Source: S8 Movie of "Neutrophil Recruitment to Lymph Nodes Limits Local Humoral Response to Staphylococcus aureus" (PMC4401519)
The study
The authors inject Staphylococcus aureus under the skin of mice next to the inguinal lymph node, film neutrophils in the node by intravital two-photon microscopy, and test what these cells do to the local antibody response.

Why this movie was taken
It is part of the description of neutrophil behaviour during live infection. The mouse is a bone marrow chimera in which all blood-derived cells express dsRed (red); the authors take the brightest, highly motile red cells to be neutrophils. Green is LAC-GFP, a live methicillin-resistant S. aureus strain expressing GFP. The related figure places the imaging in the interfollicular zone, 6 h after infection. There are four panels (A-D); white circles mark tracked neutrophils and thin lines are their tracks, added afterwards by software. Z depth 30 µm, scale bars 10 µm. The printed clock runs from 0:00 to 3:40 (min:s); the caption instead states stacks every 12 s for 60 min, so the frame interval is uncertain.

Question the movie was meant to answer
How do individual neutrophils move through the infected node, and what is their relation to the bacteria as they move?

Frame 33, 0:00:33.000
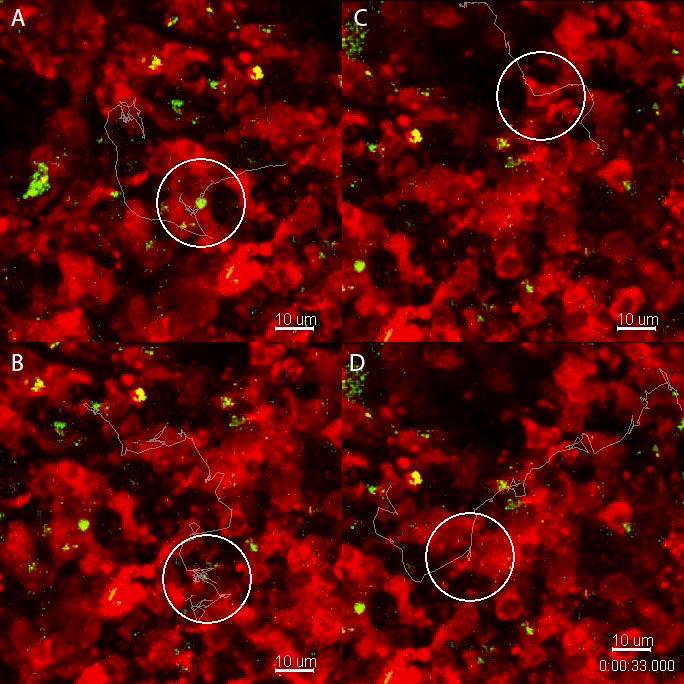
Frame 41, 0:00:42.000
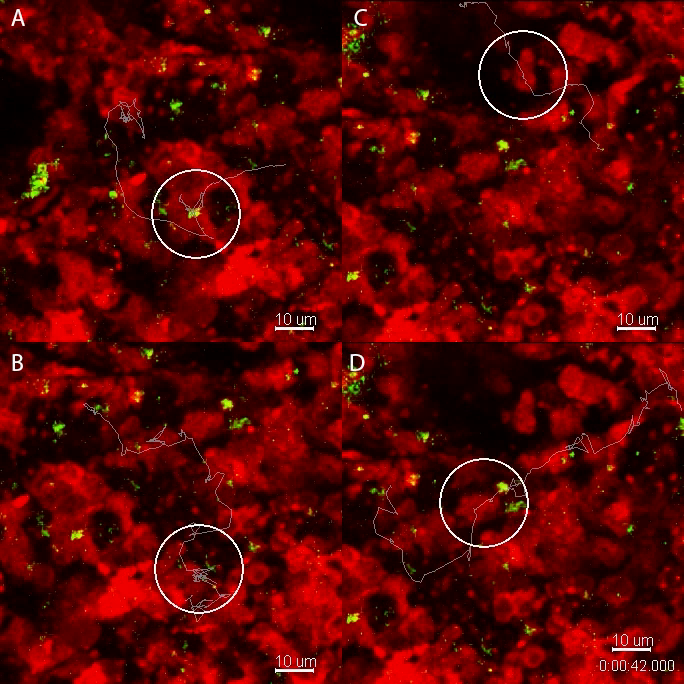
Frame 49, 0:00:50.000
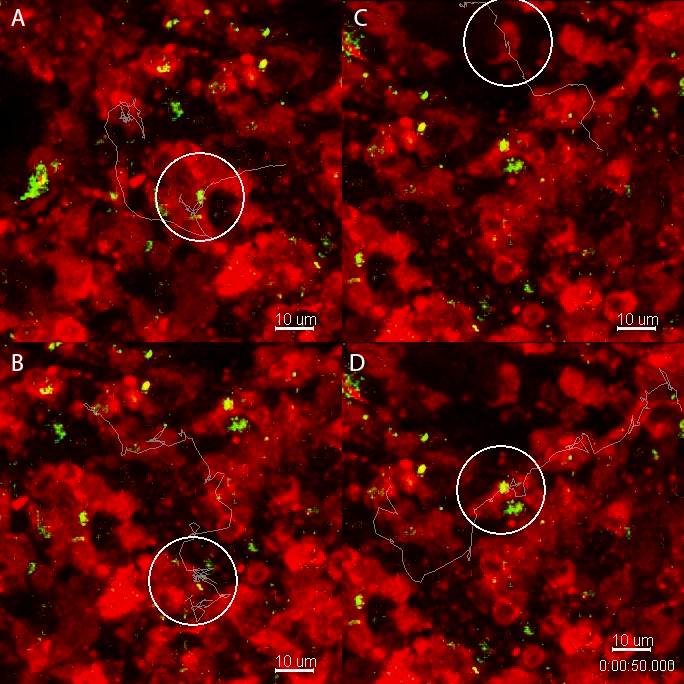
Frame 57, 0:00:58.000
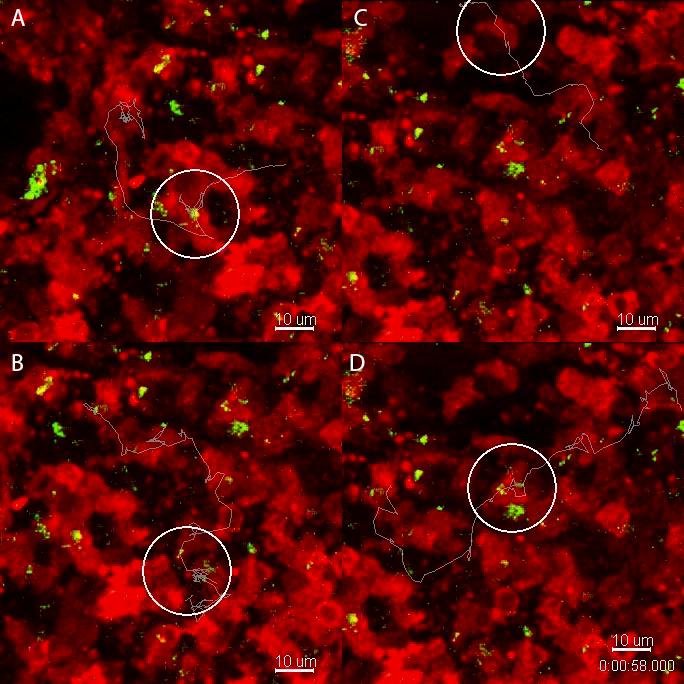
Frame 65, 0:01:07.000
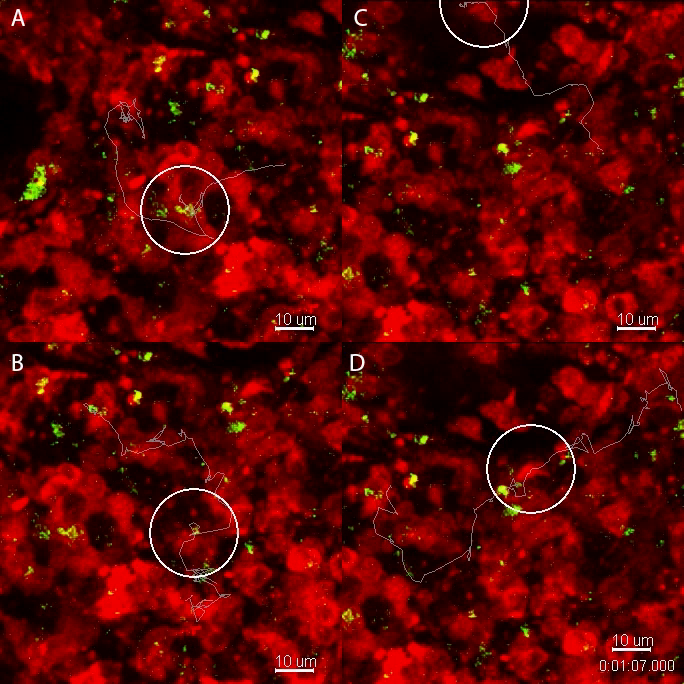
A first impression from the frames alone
D and later B run along the same short stretch of tissue in the same direction. The panels are overlapping crops of one volume, and panels C and D appear to show the same field. When the panels are registered by eye on shared GFP deposits, D (about frames 31-41) and B (about frames 79-89) pass over nearly the same stretch, roughly 10-15 µm long and within a few µm of each other. Both go the same way, about 20 stacks apart. It is also where D made a leap that looked too fast and where B made one of its longest runs. The notes treat the tracks separately. Inference: this may be a low-resistance corridor or fibre/vessel guide, or B may be following a trail left by D. In that case D's leap could be a real surge rather than a tracking error. Reticular fibres guiding leukocytes is established in other lymph node work, but no fibre is visible here.

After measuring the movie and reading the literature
Two neutrophil paths cross by chance, then diverge
Two tracked neutrophils in an infected mouse lymph node cross the same roughly 10-micrometre patch about five minutes apart, but they cross at an angle and separate, and randomly shifted paths overlap about as much, so this one crossing is not evidence of a shared lane or of one cell following the other.

Four neutrophils are followed in a live, infected lymph node, in four crops of one volume. The first reader saw cells D and B, minutes apart, run the same way along one short stretch, and suggested a corridor or a trail. Depth and stroma, which would settle it, are not in the movie. The overlap test that could be run came out against a lane.

The near-coincidence is real in the flattened image, once. The panels register to the pixel and the tissue in B and C matches stack for stack. B comes within 0.8 um of D's path at frame 85, about 25 stacks after D, both heading broadly upward.

It does not look like a shared lane. The headings differ by 44 degrees, and matched positions go from about 4 um apart to 25 um. The stretch that is both close (3 um) and aligned is 4.9 um. Random placements of B's track do as well in 25-53% of trials. With a looser 5 um tolerance the stretch is 13.8 um and the chance 7.5-21%: mildly unusual, not significant, and one of six possible pairs. Three of three artificial followers are detected. Elsewhere B and D overlap for longer in opposite directions. D's segment shows one bridging event and B's two, against a random median of one. A trail is weaker still: B leaves at once.

One part of the interpretation survives, for one of D's two leaps. At frames 33-35, in panel C, free of overlay there, the lower bright body empties while the upper fills, with signal joining them at frame 33. Of 36 directions tested, the largest gain is along D's own heading, and a comparable event occurred in 1 of 4,463 random bright pairs. The simplest inference is a stretched cell releasing its rear; Fig 3E shows cell A similarly elongated. Summed red is not conserved, so a second cell is possible. The earlier leap, frames 25-27, fails: its target was already bright, so D's identity before frame 27 is doubtful. Why D surged is untested.

In the passages and figures opened, the source paper does not report the crossing or the leap. Slow-to-fast switching and motility hotspots of neutrophils in nodes are published (PMC6881817). Three other movies offered no test. Verdict: a chance crossing, low interest.

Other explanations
(1) Low-resistance gap or fibre guide, about 10%. For: both cells cross a mostly dark gap beside dense clusters; overlap at 5 um is mildly unusual; B's segment had two bridging events; reticular fibres guide leukocytes elsewhere (established knowledge). Against: 44 deg divergence, no excess at 3 um, no repeated traffic on D's segment, no collagen channel here.

(2) B follows a trail left by D, about 2%. For: order and rough direction, 1 event. Against: about 5 min lag, immediate divergence; B never joins D's later path and elsewhere overlaps D's path in the opposite direction for longer.

(3) Tracker identity switch: about 20% for f33->35, more likely than not for f25->27 (target bright beforehand). If so, the cell called D before f27 may not be the cell that crossed the patch.

(4) Panel misregistration, below 1%.

(5) Tracks at different depths: undecidable from a flattened 30 um view; would weaken the finding further.

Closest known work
PMC6881817 (opened, passages) is nearest: neutrophils in the mouse popliteal node after influenza vaccination. Single cells switch between slow and fast phases; tracks have no preferred direction at 75 min and a collective one at 135 min; velocity heatmaps show high-motility hotspots at 6 h. Same: fast bursts by intranodal neutrophils. Differs: many tracks, vaccine not live infection, no two-cell path claim in the passages read. Left as new: nothing for the shared path; for the leap, one example of a kind already described.
PMC2933709 (abstract only): reticular network as a lymphocyte pathway.
PMC4755752 (abstract only): stromal lysophosphatidic acid supports T-cell motility in confined node tissue.
PMC9715433 (abstract only): lymphocytes crawl in a perivascular channel with exit hot spots, a real shared route, but T and B cells at venules.
PMC4401519 itself (opened): perivascular migration in S10.

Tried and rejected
Registration error. Duplicate frames (removed). Shared lane by random shifts of +-10, 20 and 41 um and by rotation, at 2, 3 and 5 um (no significant excess), with synthetic followers as positive control. Local test, B f71-97 against D f27-45: aligned 4.4 um at 3 um and 13.8 um at 5 um, so essentially the whole-track figures. Traffic by other cells: kymographs and bridging counts against 200 random segments (D segment 1, B segment 2, random median 1, 75th percentile 3). Other red cells appear briefly at the patch, e.g. f73-75, not as a stream. All pairs checked for overlap. Leap as identity switch: direction scan and random-pair base rate; rejected for f33->35, not for f25->27. Cargo: GFP lies near B at the crossing (13-24 px at f81-85) and hardly near D before f43 (0-5 px); D's later GFP sits beside the static paired clumps and was not read as uptake.

